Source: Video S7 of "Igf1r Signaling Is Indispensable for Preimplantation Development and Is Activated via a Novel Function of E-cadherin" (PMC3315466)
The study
The authors replace the E-cadherin gene in mice with chimeric cadherins and ask what each part of E-cadherin does in early embryos, and how it relates to insulin-like growth factor receptor signalling. NcEc has the extracellular domain of N-cadherin and the transmembrane and intracellular part of E-cadherin; homozygous embryos (NcEc ki/ki) carry it in place of both E-cadherin copies.

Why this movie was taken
It is one of a series of cultures with added factors, here 25 µg/ml insulin. Embryos were isolated at E2.5 and cultured in KSOM droplets under oil at 37°C. Imaging is transmitted light, greyscale, with no fluorescent marker; one picture every 15 min for 24 h. It is a single field: the embryo labelled NcEc ki/ki (red text) is at left centre, its control littermate labelled +/+ (green text) at right centre. Other embryos partly visible at the edges are unlabelled. No clock or scale bar is seen in the supplied frames.

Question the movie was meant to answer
How do the mutant and control embryos develop over a day in insulin, and do they differ?

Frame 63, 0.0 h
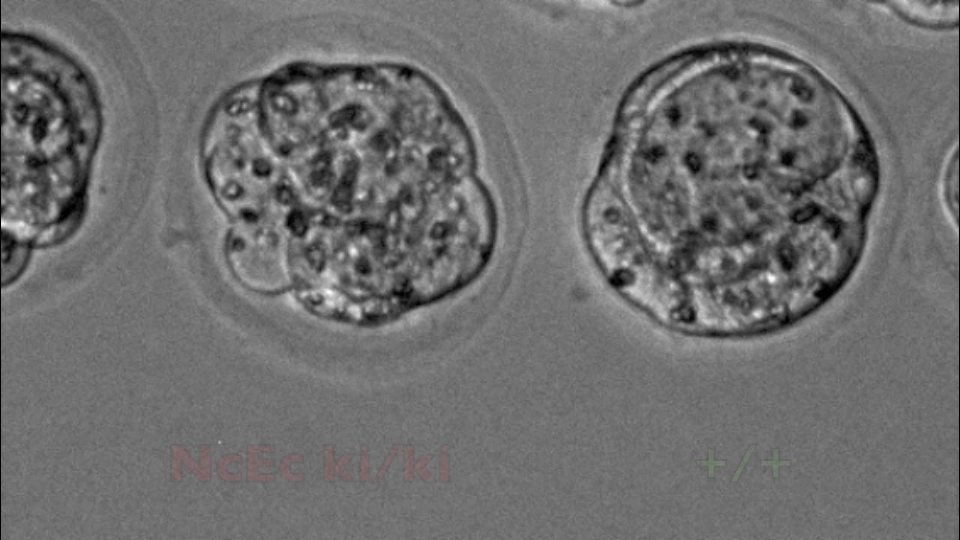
Two preimplantation mouse embryos lie inside their zonae pellucidae, at the transition from morula to blastocyst. Normally, E-cadherin junctions press the blastomeres together at compaction and help the outer cells polarise. These cells become trophectoderm, a sealed epithelium. Na+/K+-ATPase draws ions and water inward across it while tight junctions stop leakage, so a blastocoel opens and the inner cell mass is left at one side. Survival signalling through IGF1R supports these cells, and insulin at 25 µg/ml is high enough to probably activate IGF1R as well as the insulin receptor. The experiment therefore asks whether embryos adhering through an N-cadherin ectodomain can make and keep a trophectoderm when that pathway is pushed.

The +/+ embryo already appears to be cavitating: its outer cells form a smooth, stretched contour nearly filling the zona, and a curved inner boundary encloses what is probably the blastocoel, though one focal plane leaves this uncertain. The NcEc ki/ki cells cohere, so the chimera supports adhesion, but the outline is lobed, with rounded cells bulging at one side, a wide gap beneath the zona and no clear cavity. This could reflect delay or a defective epithelium; granular contents alone do not show cell death.

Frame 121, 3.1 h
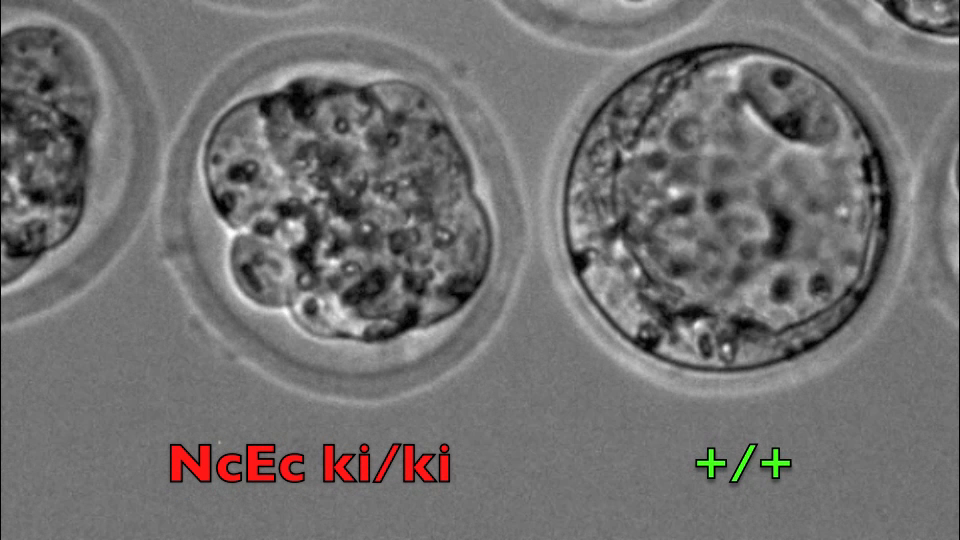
The +/+ trophectoderm is pumping fluid inward and holding it, which confirms that the curved boundary seen earlier encloses a blastocoel. The embryo widens by about a tenth, roughly a third more volume if it is a sphere. The clear space grows, and bulges between outer cells smooth away by about 2.6 h as the wall stretches and thins against the zona. Such steady swelling needs both ion transport and tight junctions that resist pressure. In the last half hour an oval cell profile appears against the wall; it is probably a trophectoderm cell rounding up, perhaps to divide, though a focal shift could also reveal it.

The NcEc ki/ki embryo neither swells nor opens a visible cavity. Its cells still cohere, but a cleft deepens around a small, rounded cell at the margin, suggesting weak local integration into the outer layer. Insulin has therefore not yet produced an expanding blastocyst here; delay remains possible.

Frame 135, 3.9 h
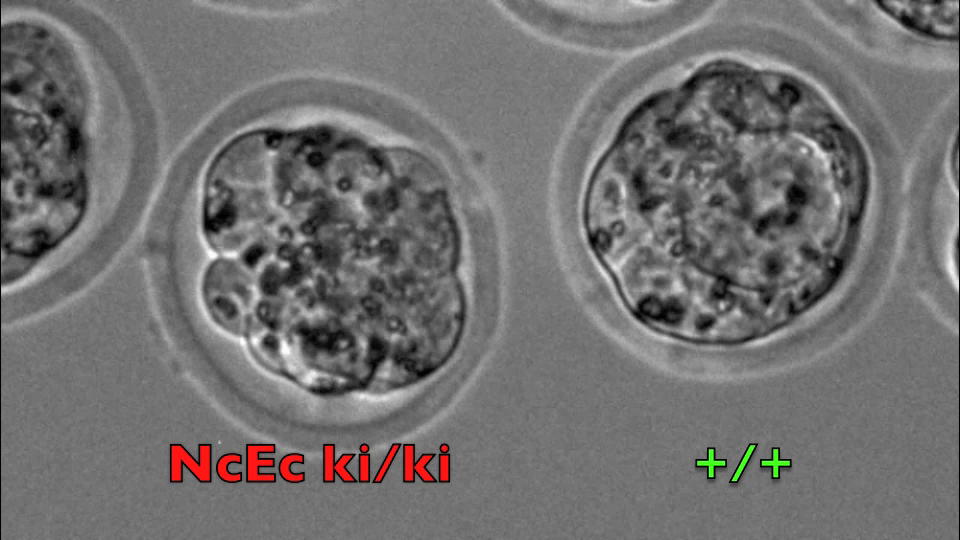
The +/+ blastocyst loses much of its cavity fluid in a partial collapse. A shrinkage of about 5% in diameter by 3.3 h gives way to an abrupt drop, complete by the next picture some 15 min later. By then its diameter is about 17% smaller than at 3.1 h, a loss of roughly two-fifths of the volume if spherical. As tension falls, the trophectoderm cells thicken and bulge, and a gap reopens beneath the zona. Such speed favours a brief leak between cells over slowed pumping; in other work collapse has been put down to the trophectoderm rupturing and letting cavity fluid escape [PMC5383253]. Rising pressure or a trophectoderm cell rounding for division may breach the seal. The oval cell seen earlier could have contributed, but its fate cannot be followed and no division is resolved. A smaller cavity persists and size barely changes from 3.6 to 3.9 h, so the wall may have resealed, though re-expansion is not yet evident.

The NcEc ki/ki embryo changes shape slightly, with its small marginal cell still attached in its cleft. With no visible cavity, it offers no comparable test of its epithelial seal.

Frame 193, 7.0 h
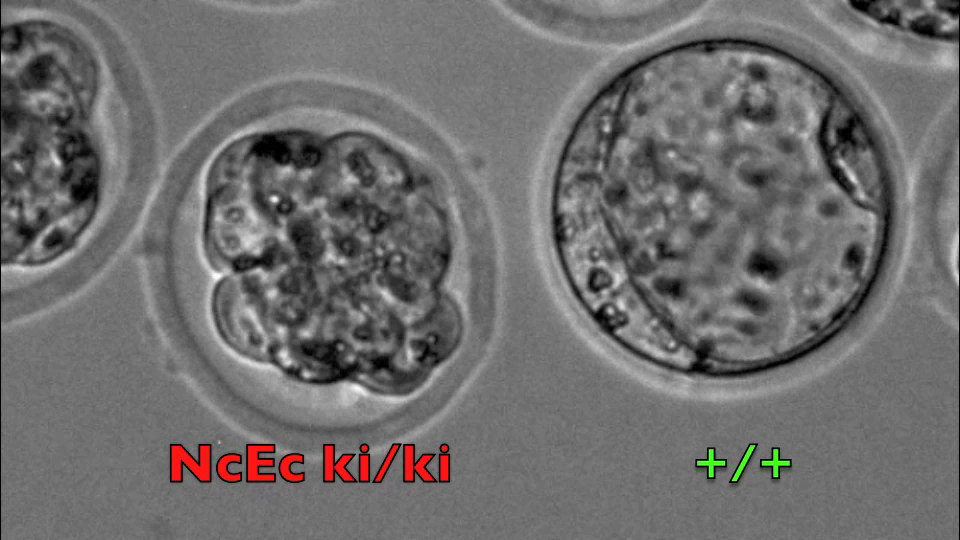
The +/+ trophectoderm has resealed and refilled its blastocoel, so the collapse was a reversible leak, not a failure of the epithelium. Its diameter rises steadily by about 22% over three hours, roughly 80% more volume if spherical, and slightly passes its size before the collapse. This gradual refill, against a loss within about 15 min, fits sustained ion-driven water entry behind restored tight junctions. Pressure stretches the mural trophectoderm into a thin sheet, presses it against a thinning zona and leaves the probable inner cell mass as a flattened crescent on one side. Opposite it, one wall cell thickens into a lens by 6.5 h and bulges into the cavity by 7.0 h; it may be rounding for mitosis, but no division is visible.

The NcEc ki/ki embryo still neither cavitates nor grows. Its cells stay attached but keep shifting, and another rounded lobe stands out at the margin by 7.0 h. Delay alone is becoming less convincing, though a poorly polarised or leaky outer layer remains a guess.

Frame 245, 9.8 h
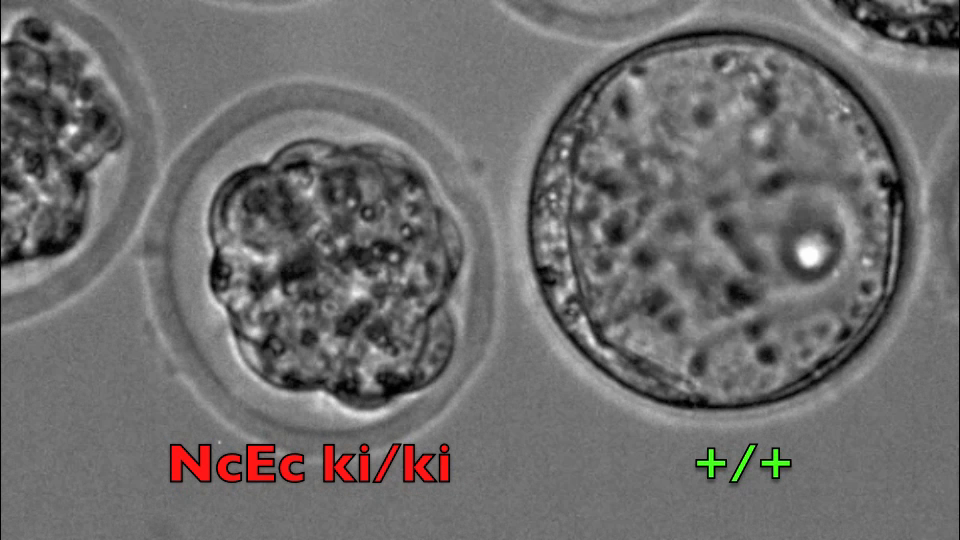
The +/+ trophectoderm keeps its seal and goes on pumping, so the blastocoel expands beyond its earlier maximum without another visible collapse. The embryo's diameter grows by about 12%, roughly 40% more volume if spherical, and the zona thins around it. The probable inner cell mass is squeezed into a narrower crescent. The wall cell that bulged inward at 7.0 h is flat by 7.5 h and stays so; it may have divided and respread, but no daughters are resolved, and simple flattening under pressure would look similar. A bright round body with a dark rim stands out within the cavity's outline by 9.8 h. It could be a rounded trophectoderm cell seen face-on or a vesicle, and its nature remains open.

The NcEc ki/ki embryo neither enlarges nor cavitates, yet its cells remain motile and adherent. Clefts become shallower while new lobes bulge elsewhere, and thin crescent-shaped profiles overlie the mass. Some outer cells may be spreading, but any such covering is not retaining a visible fluid cavity.

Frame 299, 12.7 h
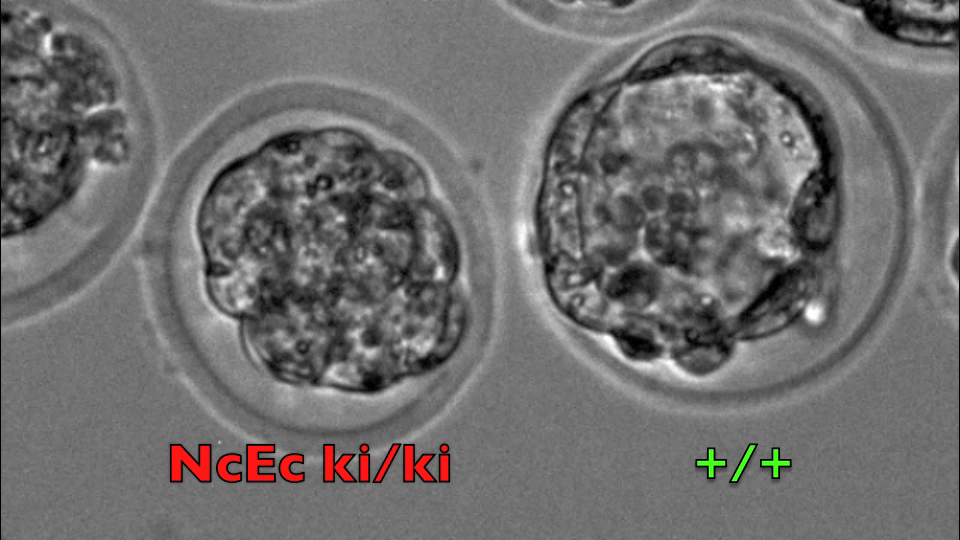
The +/+ trophectoderm keeps pumping until 12.4 h, adding about 8% to its diameter, then loses its seal. By 12.7 h, the next picture, the embryo is about a quarter narrower than at that peak, a loss of more than half its volume if spherical. Hours of filling undone within about 15 min again favour a leak under pressure. Released from tension, mural cells shorten into thick lenses and bulges, while the zona stays wide and thin, probably because it recoils less than the living wall. A cavity remains, so resealing is possible but not yet shown.

The bright body flattens into a rod as the embryo swells; after collapse a small, round bright body sits outside the wall. If they are the same, it was probably a polar body or fragment squeezed against the zona, not something in the cavity as I suggested.

The NcEc ki/ki cells remain cohesive and rearrange their lobes, some with broader, smoother outer contours, but no cavity or sustained growth appears. Insulin has still not produced visible cavitation here.

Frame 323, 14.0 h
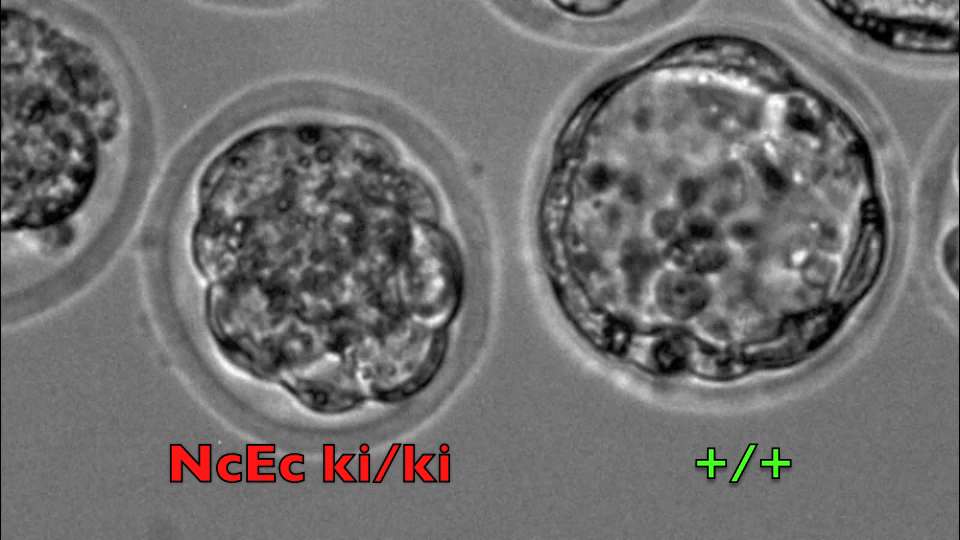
The +/+ trophectoderm has resealed and is pumping again, so this second collapse was also a reversible leak. Once refilling starts, after 12.9 h, the embryo regains about 9% in mean diameter, roughly 30% more volume if spherical, but stays well below its 12.4 h peak. As pressure returns, most of the thick, bulging mural cells stretch flat, including one that stands out as a plump oval at 13.1 h, and the gap beneath the zona narrows. The bright body outside the wall fades by 12.9 h; a ringed profile then appears within the outline, but I cannot tell whether it is the same object.

The NcEc ki/ki cells remain attached, and the mass lengthens by about a tenth along one axis, mostly late. Clear, lens-shaped areas become more distinct at its margin. They could be small pockets of trapped fluid, which would suggest local pumping, or merely thin or rounded outer cells. They do not merge into a blastocoel.

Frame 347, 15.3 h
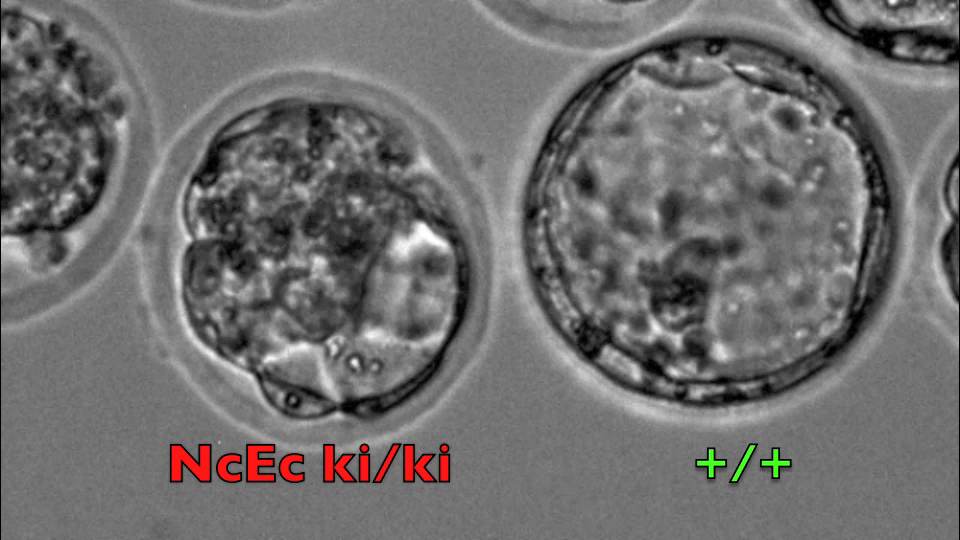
The NcEc ki/ki embryo appears to begin cavitating, the first sign here that its outer cells can move fluid inward and hold it. The clear areas at one margin change little up to 14.6 h, then enlarge quickly. By 15.3 h the cleft between two lobes has smoothed into one thin, curved wall, with the granular cells displaced to the other side. The embryo grows by about 8% in mean diameter. Local ion transport behind working junctions is the likely cause, though a swollen, vacuolated cell could look similar. Internal partitions suggest separate pockets that have not fully merged, while the opposite side stays lobed. This strengthens my trapped-fluid reading and makes delay plausible again. The movie alone cannot say whether insulin enabled it.

The +/+ trophectoderm keeps refilling its blastocoel, adding about 9% in diameter, but is still about a tenth narrower than at its 12.4 h peak. A thick cell bulging into the cavity through 14.6 h has flattened by 14.9 h, and the outline becomes nearly circular as pressure stretches the wall.

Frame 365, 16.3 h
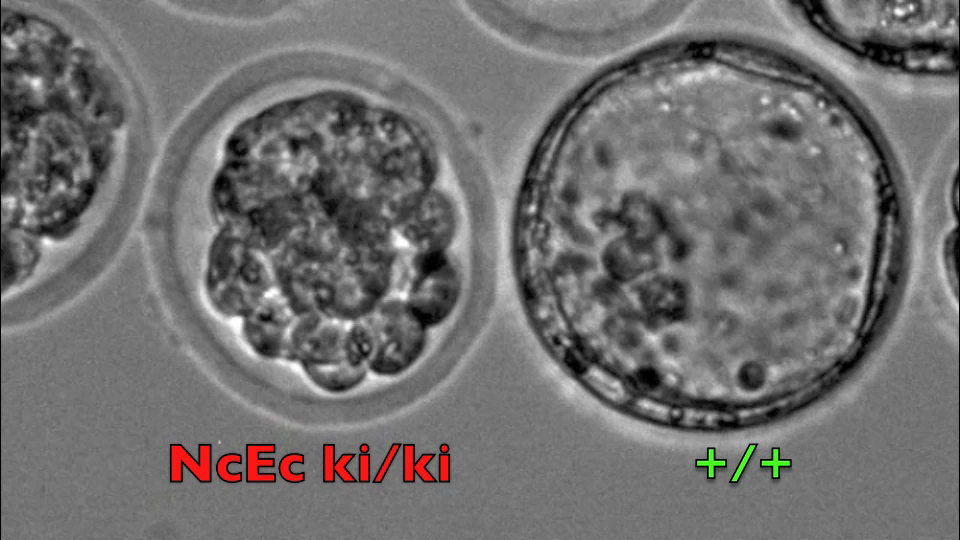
The NcEc ki/ki embryo fills its new cavity further, then loses most of the fluid in a rapid collapse. Up to 15.9 h the clear space widens and its partitions fade, so the pockets may be merging. By 16.0 h the wall buckles, and by 16.3 h, one picture later, the embryo is about a tenth narrower on average and only slivers of cavity remain. As tension falls, the thin wall shortens into several plump, rounded cells still attached around a granular core, probably the inner cell mass. This makes the swollen-cell alternative I raised unlikely: several outer cells had formed a stretched, trophectoderm-like epithelium that held fluid. The speed again favours a leak. Because +/+ collapses too, one collapse does not show weaker NcEc junctions; refilling would be the test.

The +/+ trophectoderm keeps pumping, adding about 6% in diameter, though it remains about 6% narrower than at its 12.4 h peak. Its wall stays taut against a thin zona. Clustered rounded cells become clearer against the cavity, perhaps inner cell mass seen partly face-on.

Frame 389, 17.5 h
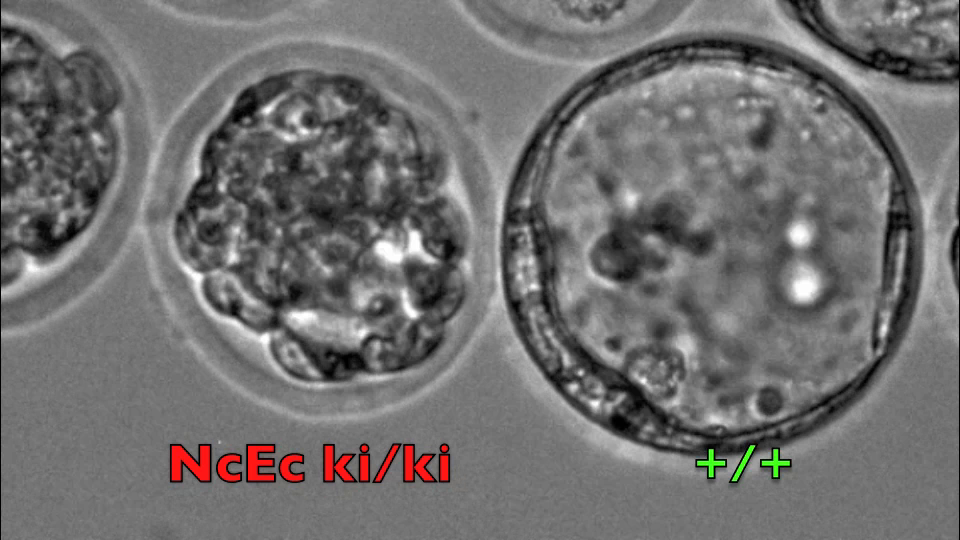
The NcEc ki/ki embryo starts to refill after its collapse, so its outer cells have probably regained enough of a seal to hold pumped fluid, the test I set earlier. Clear clefts between the granular core and the outer layer widen from 16.7 h, and by 17.5 h the embryo is about 7% wider on average. Several plump outer cells flatten into lenses as the wall is pulled out again. N-cadherin's ectodomain can therefore support at least a partial recovery here. The fluid still lies in irregular pockets, largest at 17.1 to 17.3 h and somewhat narrower at 17.5 h, so the seal may be intermittent, though cells shifting through focus could also explain this.

The +/+ trophectoderm keeps pumping without a leak, adding about 6% in diameter and regaining its 12.4 h peak size, five hours after the collapse. A thick cellular crescent becomes clear along one wall; it may be inner cell mass turning edge-on, leaving the identity of the rounded cluster seen earlier uncertain.

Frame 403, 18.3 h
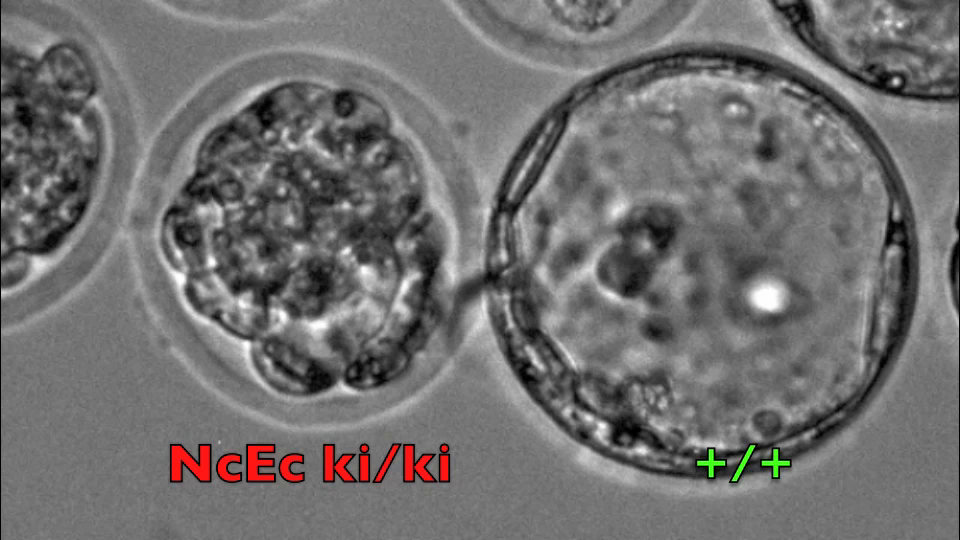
The NcEc ki/ki embryo keeps fluid inside but its refilling stalls, with pumping probably offset by leakage. The pocket beneath the outer cells rounds out by 17.8 h, then is less distinct by 18.2 h, and the embryo's overall width barely changes. This weakens the case for a full recovery and fits the intermittent seal I suggested, although fluid could simply be shifting between pockets. At 18.3 h the outer cells beside the fluid, plump and separate at 18.2 h, look like a continuous, curved layer with a thin boundary facing the granular core. They may be spreading into an epithelium again, but the embryo has also shifted, so a new view of the same cells is possible. The wide gap beneath its thick zona shows that little outward pressure has built up.

The +/+ trophectoderm stays sealed and adds only about 2 to 3% in diameter. Its wall cells remain stretched flat against the thinned zona, which may now be resisting further swelling.

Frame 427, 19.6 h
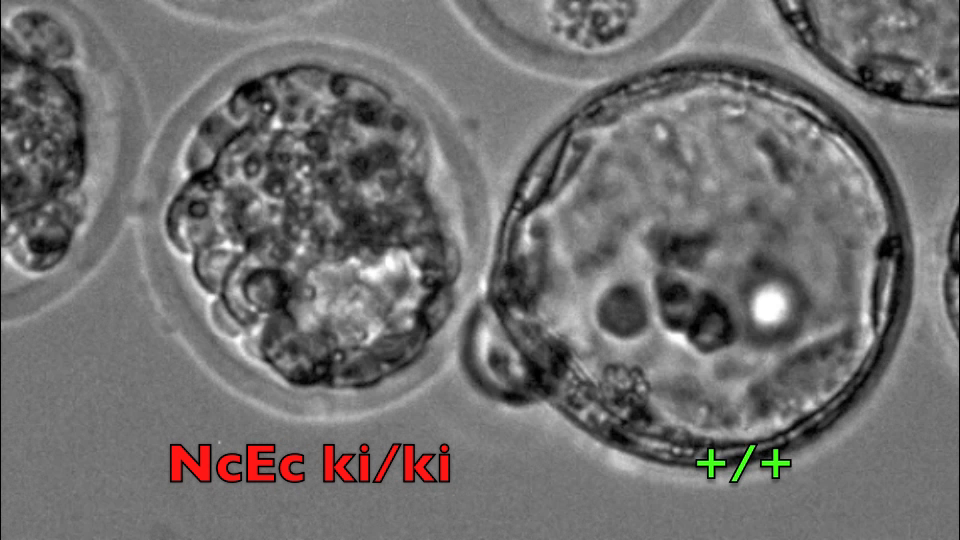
The +/+ blastocyst appears to begin hatching, with trophectoderm pushing out through a local breach in the zona. A small bulge shows beyond the wall at 18.6 h, with a fainter, larger curved outline out of focus beside it, is inconspicuous at 18.9 h, then widens to about a fifth of the embryo's width by 19.4 h. Part of that growth may be the lobe moving into focus, and the oblique shadow at this site at 18.3 h may already have been part of it. The main body narrows by roughly 5% in one step between 18.6 and 18.8 h and then holds, so some fluid or tissue may have moved outward, or leaked slightly, while the cavity stays open and the wall taut. Pressure against the thinned zona fits the resistance I suggested; in other work hatching combines enzymatic digestion of the zona with cycles of expansion and contraction [PMC5572699]. Rounded bodies in view separate and regroup, but their identity remains unclear.

The NcEc ki/ki embryo resumes filling. Its pocket, smallest at 18.7 h, broadens steadily by 19.6 h while mean diameter rises about 4% and nearby outer cells form a smoother contour. This supports renewed sealing, but the embryo remains far from pressing on its thick zona.

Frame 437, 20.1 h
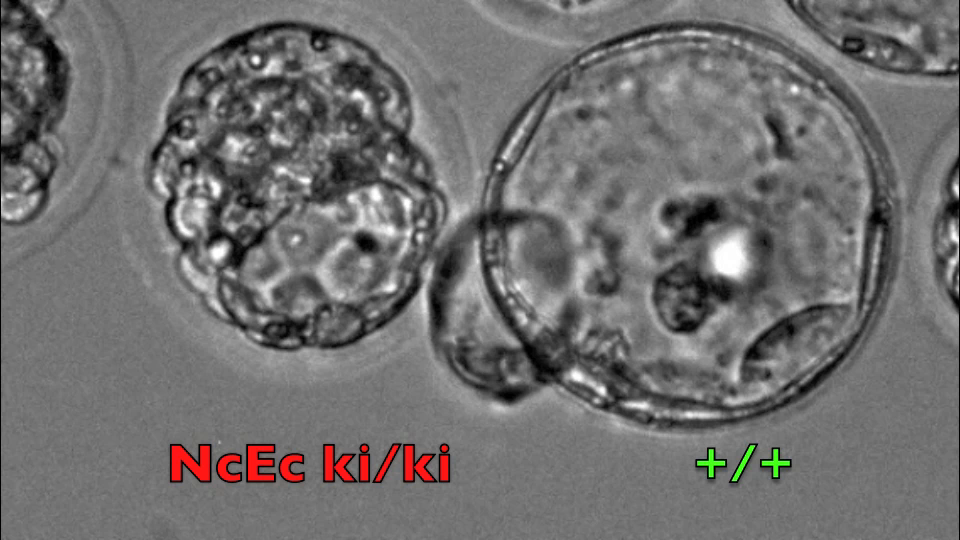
The +/+ blastocyst keeps hatching, but how far the trophectoderm lobe advances is uncertain. It stays small until 20.0 h; at 20.1 h a dark-edged vesicle, about a third of the embryo's width, is seen overlapping the main body. The focal plane moves at the same moment, blurring the main wall and sharpening the vesicle, so much of the apparent growth is probably a lobe that was already there coming into view. The main body changes by no more than 1 to 2% in width and its cavity stays taut, so there is no sign of collapse and the herniated trophectoderm probably remains part of a sealed epithelium. Far from the breach, one wall cell swells into a long dome by 19.9 h; it may be rounding for division, but none is seen.

The NcEc ki/ki embryo consolidates a single larger blastocoel, clearly by 19.9 h, before the change of focus sharpens its border at 20.1 h. Its overall size barely changes, so cavity growth probably comes from outer cells thinning and the granular core compacting to one side. Polygonal outlines across the cavity look like mural trophectoderm cells seen face-on, joined in an epithelial sheet; the partitions I took at 15.3 h for separate pockets may have been such borders. NcEc junctions thus support delayed blastocyst formation here, still without hatching.

